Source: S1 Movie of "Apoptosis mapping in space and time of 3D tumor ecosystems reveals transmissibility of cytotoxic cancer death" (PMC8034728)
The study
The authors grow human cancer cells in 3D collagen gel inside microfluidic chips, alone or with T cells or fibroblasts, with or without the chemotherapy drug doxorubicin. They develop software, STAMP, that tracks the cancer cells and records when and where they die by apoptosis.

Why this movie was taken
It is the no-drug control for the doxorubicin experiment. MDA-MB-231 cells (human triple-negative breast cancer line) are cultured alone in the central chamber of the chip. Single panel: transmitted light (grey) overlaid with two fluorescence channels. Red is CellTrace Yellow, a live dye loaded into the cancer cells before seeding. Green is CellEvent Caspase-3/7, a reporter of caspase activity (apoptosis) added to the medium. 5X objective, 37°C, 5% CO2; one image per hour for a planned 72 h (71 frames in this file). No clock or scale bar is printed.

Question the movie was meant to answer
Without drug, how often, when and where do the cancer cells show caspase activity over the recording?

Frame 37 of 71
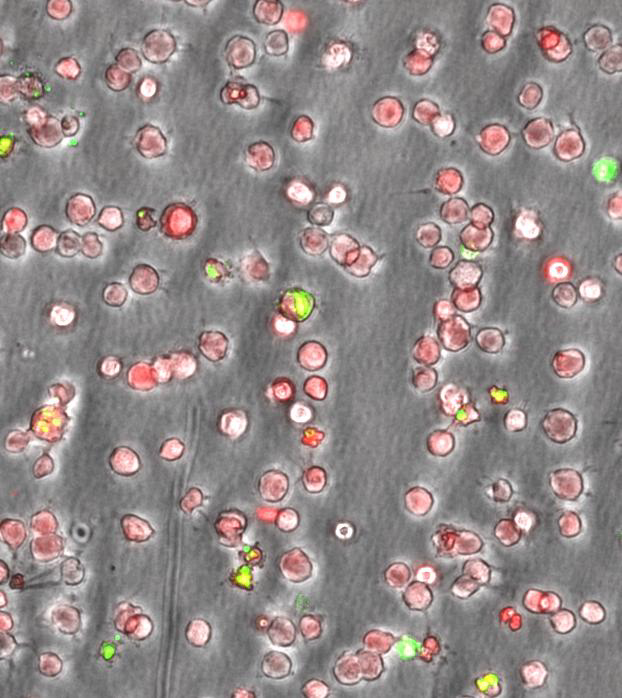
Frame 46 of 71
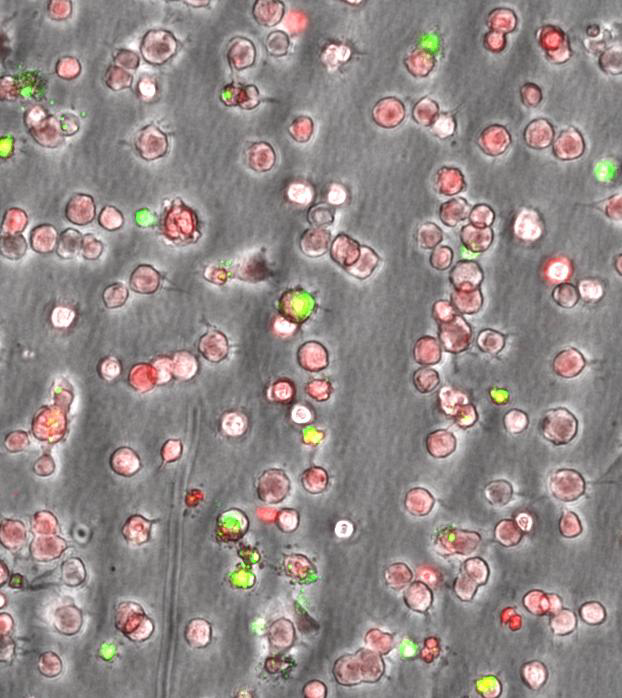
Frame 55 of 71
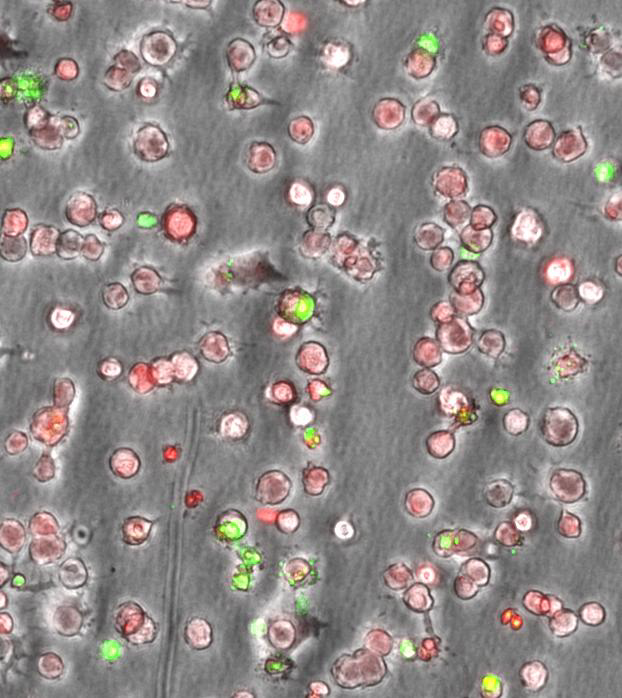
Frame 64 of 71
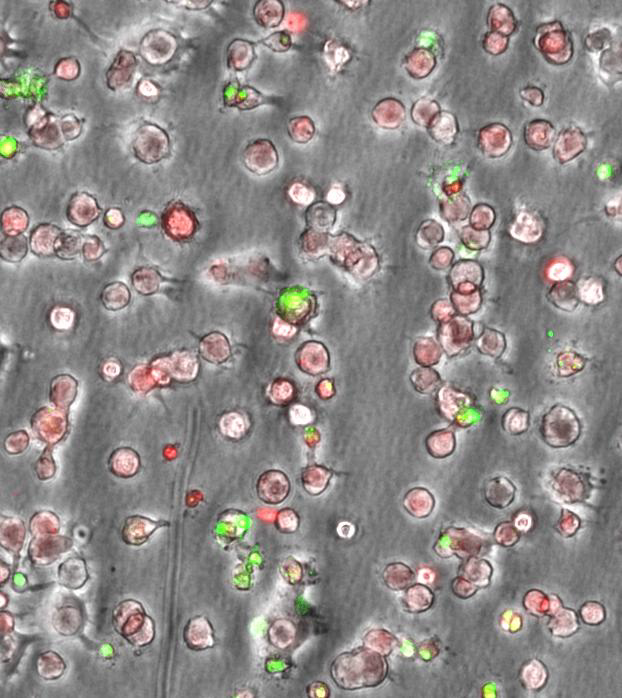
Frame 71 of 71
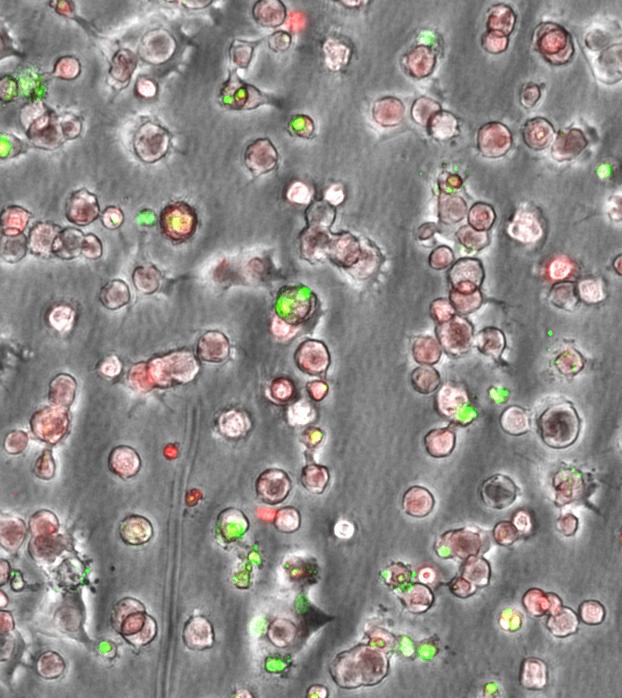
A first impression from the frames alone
The cells that spread or flatten tend to sit next to CellEvent-positive remains. Seen: most cells stay round for 70 h, yet several of the clearest spread or polarised cells touch or nearly touch a CellEvent-positive body, and most spread after that body appeared. Not all fit: some pale spreading cells at the lower and upper left have only small positive bodies nearby. Inference: corpses might release pro-migratory signals, provide an adhesive surface or loosen the matrix, so baseline death could help start the invasive shape. Alternatively, both could mark the same places, such as a chip surface or locally different collagen. The earlier notes treat death and spreading as separate events.

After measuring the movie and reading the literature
Some cancer cells reach toward dying neighbours
In one drug-free 3D culture of breast cancer cells, 11 of 31 cell arms pointed at a nearby dying cell where about four or five were expected by chance, but this did not repeat significantly in the drug-treated movie and only weakly in a lung cancer movie.

The direction test that supports this reading passed in the original movie only. It failed in the doxorubicin movie (6 of 17 processes, p=0.14) and was ambiguous in the lung movie (4 of 40; p=0.003 against shuffled corpses, 0.18 against random directions). What follows is therefore a claim about one field.

Most MDA-MB-231 cells in this drug-free gel stay round for 70 hours. The first reader noticed that spread cells tend to lie beside CellEvent-positive remains. Scored by hand, mainly in the blue channel, 23 spread cells lie a median 46 pixels from a corpse against 65 for 110 round ones (p=0.012; 0.04 without the three cells at the first corpse). Many round cells are just as close. The wedge cell sits by a green object present from frame 1, the triangular cell points away, and the lower-right flat cell spreads away from its corpse.

Direction is stronger. Eleven of 31 processes point within 30 degrees of a nearby corpse, against about four or five expected. This holds across thresholds, and dropping any single corpse leaves at least eight. Without the first-corpse trio it is 8 of 28, with p=0.015 or 0.057 by null. When the first corpse wrinkles at frames 6-7, three neighbours become teardrops pointing at it by frame 16. At a second corpse, bands link it to a cell 55 pixels away a few hours after it condenses, before it turns green. The flat cell spreads two to three hours after its neighbour collapses, though a process already joined them.

The doxorubicin movie contains vivid single examples: a cell sends an arm to a dying neighbour and later seems to surround the remains, and a corpse is reached from opposite sides. Its many extra corpses bring no obvious extra flattening.

Seen: aimed processes in one field. Inferred: an attraction like clearance by non-professional phagocytes. Untested: signals, engulfment, and pulling of collagen by the collapsing cell, which could explain some straight bands. That death starts an invasive shape in general is not shown.

The passages, Figs 2-5 and two supplements examined do not report this; Fig 1 and figures after 5 were not opened. Engulfment between tumour cells is known (opened; checks, abstracts), so this would be a new setting for a known behaviour. Independent blind scoring of all fields, single-cell laser killing, membrane and collagen imaging, and phosphatidylserine blockade would decide.

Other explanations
1) Chance or scorer bias plus ordinary late spreading. For: S2 not significant, S3 only on one null, hand scoring, spread cells far from corpses. Against: S1 robustness and convergent cases. 0.35 as whole explanation.
2) Collagen mechanics: the collapsing cell pulls or aligns fibres and neighbours follow, or dark bands are fibre bundles or retraction fibres. For: straight bands thicker at the corpse end later; bridge appears as the target shrinks. Against: curved arm that the cell later lies along. 0.3 as main mechanism; may coexist.
3) Pre-existing contact. For: checks (f30) and 29 (taper at f5, before the death). Against: separate round cells earlier in checks. 0.25 for some pairs.
4) Shared location, such as a chip surface. For: spread cells cluster lower left and lower centre. Against: does not predict direction. 0.2 for flattening.
5) Aiming at any neighbour rather than corpses. For: cells stand in columns and the S3 rotation null is not beaten. Against: the S1 shuffle uses living bodies as decoys and is exceeded. 0.15.
6) The contacting cell kills the target. Collapse precedes or coincides with contact in most followed cases, with the exceptions under 3. 0.05.

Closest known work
Nearest opened: PMC9632905 (in part). Doxorubicin-made senescent MCF-7 and 4226 tumour cells contact, overtop and engulf other tumour cells; it mentions possible efferocytosis of dead or dying cells. Same: tumour cells wrapping tumour cells. Differs: senescent predators, mainly living prey, days 3-8 after drug. Left as new: a drug-free 3D collagen field in which 11 of 31 processes aim at dying neighbours, with timing.
Abstracts only: PMC6695441 (non-professional phagocytosis general in 21 normal lines, long described in cancer cells), PMC3409234 (LIP-expressing breast cancer cells engulf neighbours), PMC13522565 (zebrafish epithelial clearance), PMC10669708 (senescent cancer cells engulf neighbours). Four searches found no paper on cancer cells in collagen aiming processes at apoptotic neighbours; not exhaustive.

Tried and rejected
Flattening as readout: modest proximity, and three of the five named examples do not support it cleanly. More corpses, more spreading: not seen by eye in S2. CellEvent onset as time of death: visible collapse can precede it by many hours (f29 against f44). S2 as replication: failed. S3 as replication: ambiguous, shuffle p=0.003 and rotation p=0.18 at 75 px, neither significant at 120 px. Automatic shape segmentation not used because cells overlap and dye fades. Whole-frame drift excluded.

